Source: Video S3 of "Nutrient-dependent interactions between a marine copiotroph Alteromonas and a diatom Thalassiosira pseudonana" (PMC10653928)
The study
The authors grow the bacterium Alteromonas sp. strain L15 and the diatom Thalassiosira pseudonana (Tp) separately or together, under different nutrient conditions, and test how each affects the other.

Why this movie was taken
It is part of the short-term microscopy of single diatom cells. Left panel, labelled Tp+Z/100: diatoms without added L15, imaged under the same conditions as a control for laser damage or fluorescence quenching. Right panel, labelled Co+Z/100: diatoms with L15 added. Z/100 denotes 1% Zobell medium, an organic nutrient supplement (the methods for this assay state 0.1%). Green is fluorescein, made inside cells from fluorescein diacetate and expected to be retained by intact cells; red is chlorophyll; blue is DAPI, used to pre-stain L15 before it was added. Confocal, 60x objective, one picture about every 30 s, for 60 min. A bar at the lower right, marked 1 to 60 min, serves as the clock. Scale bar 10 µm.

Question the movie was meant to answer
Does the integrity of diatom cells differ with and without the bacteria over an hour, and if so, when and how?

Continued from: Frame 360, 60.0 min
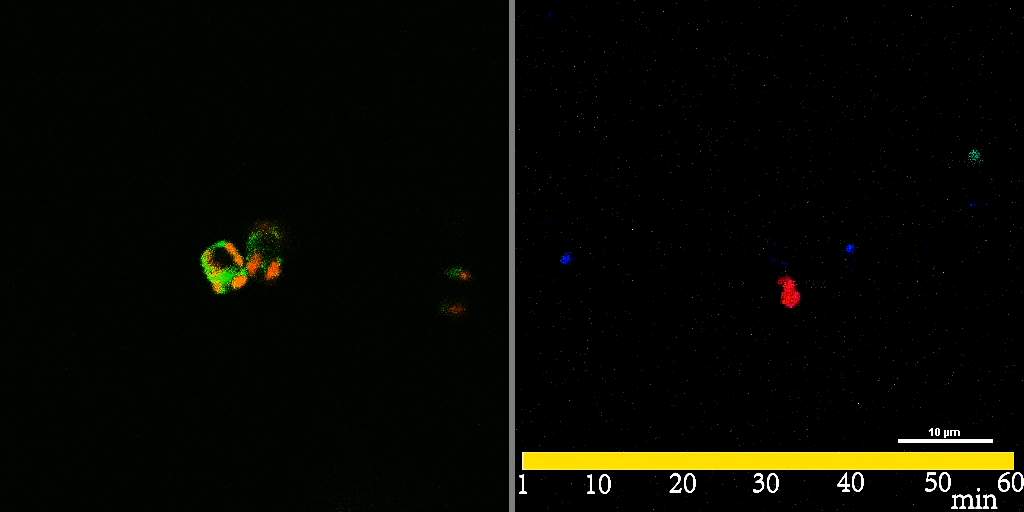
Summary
An intact *T. pseudonana* cell with active esterases retains fluorescein, while chlorophyll reports its plastids separately. The diatom with L15 began grainier than the controls but about as bright per unit area as the larger one. Its dye was highest near 13 min, edged down slowly until about 25 min, then fell: to some 70% of its start at 28 min, half at about 34 min, under a quarter at 38.5 min, and nothing detectable from about 43 min. The last dye sat in pockets about 1 µm across at the cell ends, one of which collapsed within half a minute near 34.5 min. Total chlorophyll stayed nearly constant, though its outline contracted late. A DAPI-stained L15 approached at about 19.4-20.4 min, then stayed about 6 µm from the chloroplasts, probably loosely attached; fainter DAPI material lay within about 1 µm of the upper plastid only from 51.5 min. The control diatoms kept both signals for the hour, and further control diatoms came into focus with both. The simplest reading is a slow membrane leak with the plastids still in place, probably linked to L15, by a mechanism this movie does not show.

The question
The movie answers partly. Integrity did differ: the diatom with L15 lost its fluorescein mainly between about 26 and 43 min, whereas the controls still held theirs at 60 min. The 20.4, 38.5 and 60.0 min frames show before, during and after. The loss took about a quarter of an hour and spared chlorophyll, which suggests leakage rather than bursting of the whole cell. Retained control dye makes laser damage or quenching unlikely as a general cause. The mechanism stays open: no stained bacterium visibly touched the diatom before the loss, but few bacteria are visible here, while in the study's bright-field movies rods crowd around diatoms, so unstained cells or contact outside the optical section are quite possible. One diatom cannot establish that L15 was responsible, and without a culture lacking the supplement the movie cannot say whether it was needed.

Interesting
1. The diatom kept its chlorophyll for about 17 min after losing dye, while the plastids drew into a smaller outline. The plasma membrane or esterase activity may fail before pigment breaks down. I am fairly confident of the order, less of the cause. A membrane-impermeant nucleic acid dye, a pH sensor and photosystem II fluorometry would separate leakage, acidification and photosynthetic failure.

2. The dye left in two ways, a gradual thinning and one sudden collapse of a rounded pocket, with the nearest tracked L15 about 6 µm away. A diffusible factor or unseen contact could act. Published comparison suggests L15 needs attachment, whereas exudates of a related strain suffice (PMC13059764), so confidence in a diffusible factor is low. Cell-free L15 supernatant, heat-treated supernatant, and L15 behind a membrane could be tested on many diatoms, with three-dimensional imaging of fully labelled bacteria.

3. Bodies about 2 µm across gained, held and lost fluorescein, some with steady DAPI signal. They could be L15 hydrolysing leftover fluorescein diacetate, clumps or debris. Their appearance is clear, their identity is not. L15 carrying a spectrally separate fluorescent protein, imaged with fluorescein diacetate and no diatoms, would test this.

